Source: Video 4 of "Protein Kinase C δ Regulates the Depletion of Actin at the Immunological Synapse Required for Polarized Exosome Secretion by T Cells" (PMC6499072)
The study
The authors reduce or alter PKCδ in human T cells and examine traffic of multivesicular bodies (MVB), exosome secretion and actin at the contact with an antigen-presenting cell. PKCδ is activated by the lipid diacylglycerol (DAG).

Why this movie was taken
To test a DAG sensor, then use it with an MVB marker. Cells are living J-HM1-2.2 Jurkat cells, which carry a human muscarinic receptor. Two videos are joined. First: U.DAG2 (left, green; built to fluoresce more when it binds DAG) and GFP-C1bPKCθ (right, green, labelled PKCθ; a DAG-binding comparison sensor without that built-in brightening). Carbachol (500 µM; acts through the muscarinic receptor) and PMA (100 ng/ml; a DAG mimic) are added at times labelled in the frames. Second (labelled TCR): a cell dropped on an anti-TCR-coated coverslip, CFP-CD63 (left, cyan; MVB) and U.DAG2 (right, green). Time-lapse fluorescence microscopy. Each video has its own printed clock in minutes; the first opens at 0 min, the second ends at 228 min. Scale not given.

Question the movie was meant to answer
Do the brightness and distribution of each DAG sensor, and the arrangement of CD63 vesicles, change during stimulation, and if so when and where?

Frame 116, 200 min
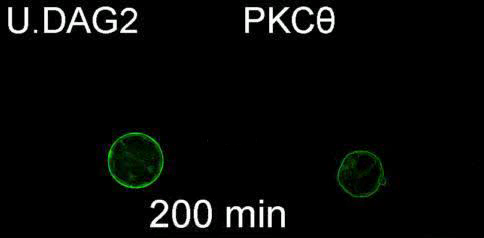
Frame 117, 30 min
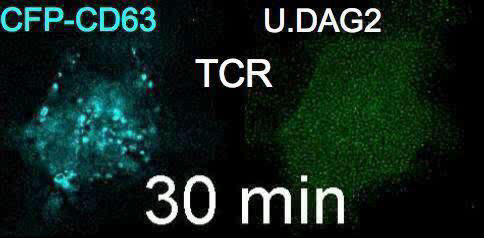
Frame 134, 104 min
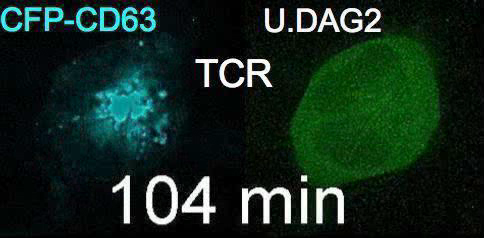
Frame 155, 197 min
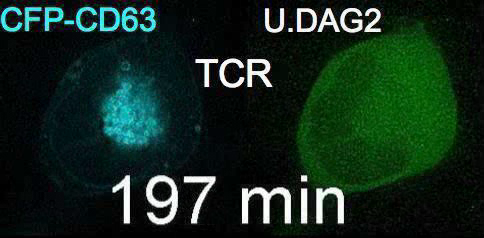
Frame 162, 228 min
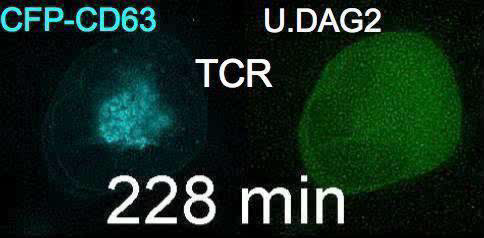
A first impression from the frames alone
Early U.DAG2 specks on CD63 vesicles do not grow as CD63 brightens, which argues against simple CFP bleed-through. Seen: faint U.DAG2 specks match the central CD63 vesicles at about 47-74 min (clearest near frame 125). When CD63 packs into its brightest core (104-166 min), U.DAG2 shows at most a diffuse zone at 131-148 min and no matching bright core at 166-184 min. Known: bleed-through should scale with the CFP signal at each position. Inference: the movie holds its own partial bleed-through control. The specks may be real, transient sensor binding to MVB membrane (DAG on the limiting membrane) before or during clustering. That would place DAG on the MVBs early, not once they are polarised. Rising cytoplasmic U.DAG2, a clipped CD63 core and changed display scaling could also hide later specks.

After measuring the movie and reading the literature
Early sensor specks on vesicles cannot exclude bleed-through
In the one stimulated T cell shown, faint spots of a lipid sensor do sit on internal vesicles early and are no longer distinguishable late, but for most of the movie their average brightness stays a roughly fixed small fraction of the vesicle dye, so the movie cannot tell true sensor binding from dye leaking between colour channels.

The deciding tests (CFP-CD63 alone, U.DAG2 alone, a C1-dead sensor, raw unclipped images) cannot be run from this paper's files. What follows is one cell, deconvolved and compressed.

When the T cell settles on anti-TCR, its CD63 vesicles are scattered and then gather into a tight central mass. The reader saw faint U.DAG2 specks on those vesicles early and none later, and argued that a CFP leak should instead have grown.

Seen: the specks exist. The two panels match in fine structure at one offset only. At about 48-74 min 37 of 43 specks lie on CD63 (chance 0.31). The share then declines gradually, 26/44, 21/41, 13/38, to 9/59 at 188-228 min (chance 0.26). Injected specks of median early brightness are recovered in 81-91% of late-core trials.

Also seen, and against the reader: averaged over vesicles, green excess is a steady 5-6.5% of CFP excess from 30 to 184 min, which is what a leak predicts and was named in advance as a refutation. Vesicles with unclipped CFP scatter around one line no more than noise; uneven ones are those whose CFP may be clipped. Contrast per vesicle falls as vesicles merge, so a fixed leak could also yield fewer detectable specks (inference, not simulated). The core is a CFP plateau without usable fine structure.

Against a pure leak: central vesicles have twice the slope of others at 48-74 min, though not at 105-184 min; the slope drops after 188 min; and the late core is 5.5-7.1 units below the brighter cytoplasm where leak would add 7.6-9.4. Exclusion of soluble sensor by packed organelles, cell thickness and clipping could explain these. The diffuse zone at 131-148 min fades mainly because surroundings brighten; core green stays at 91-93.

Video 5 repeats the vesicle match in its one cell (1 of 1) but not clearly the early-then-lost sequence. GFP-PKCδ and GFP-actin panels match CFP-CD63 too. The very-low-GFP cell in Video 2 gives a small slope at unknown gain.

The paper already claims sensor on MVB. Its fixed-cell image, with red antibody and no CFP, places U.DAG2 at clustered CD63: this supports real binding in general and speaks against binding only early. Fig. 5B gives whole-cell intensity only, and text searches found no live CFP/GFP crosstalk control.

Verdict: observation confirmed in one cell, with a wider time window; bleed-through neither excluded nor shown.

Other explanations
1) Simple CFP bleed-through or other imaging cause: about 45%. For: near-constant slope 30-184 min; unclipped vesicles at noise. Against: on/off-core difference at 48-74 min, late slope drop, no late core excess. 2) Mixture of leak and real sensor: 45%. For: fits both sets of facts; the source's Fig. 6A shows U.DAG2 with red-labelled CD63, without CFP, in fixed cells. Against: not separable here. 3) Mainly real sensor, early only (first reader): 10%. For: 37/43 specks on CD63 early, 9/59 late, injection controls passed. Against: average signal persists to 184 min; Fig. 6A has sensor at already clustered CD63; Video 5 shows no such sequence. For the separate diffuse zone at 131-148 min: organelle-rich cytoplasm between nuclear lobes is likely (inference); core green is flat at 91-93 while surroundings rise. Green-to-cyan crosstalk: Video 8's actin streak is faintly visible in its CFP panel, but here the vesicle CFP excess (about 65) is far above the green excess (about 4), so it cannot make the vesicles. Noise, codec or misregistration: against, a single correlation peak in every time window. Autofluorescent vesicle content in both channels: untested, counted within rival 1.

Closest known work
Nearest opened: PMC6499072 (source; passages and figures). Same: U.DAG2 located on CD63 MVB after T-cell activation. Differs: whole-cell kinetics and fixed colocalisation at the clustered stage, no per-vesicle time course; left as new is only the early-versus-late vesicle timing, in one cell and confounded. PMC3422227 (opened, passages): circularly permuted GFP DAG sensor, Gq response in HEK293; no MVB result in passages read. PMC7177964 (opened, passages): review from the same field on T-cell exosome secretion; no U.DAG2 or DAG-sensor passage returned. PMC5897431 (opened, passages): imaging MVB traffic, widefield blur and deconvolution; no CFP/GFP crosstalk test in passages returned. PMC4533005 (search abstract only): DAG on cytosolic and lumenal endomembrane faces, MDCK. PMC3131963 (not available; title from reference list): DGKα and MVB maturation.

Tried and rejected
First panel alignment used too narrow a range and hit its edge; widened. A first speck count with a mask that omitted the core interior (39/43 early, 4/59 late) was biased against late core specks; redone with CFP level (37/43, 9/59). Core-versus-ring ratio (0.07-0.17) was dropped as a leak measure because the ring includes dark nucleus; it would otherwise look like a roughly constant leak. Late in-core CFP peaks may be deconvolution or codec texture, so the late slope drop is not proof of lost signal. Videos 2 and 8 as controls: limited by unknown gain and GFP partners. Not done: a simulation of speck counts under a fixed leak.

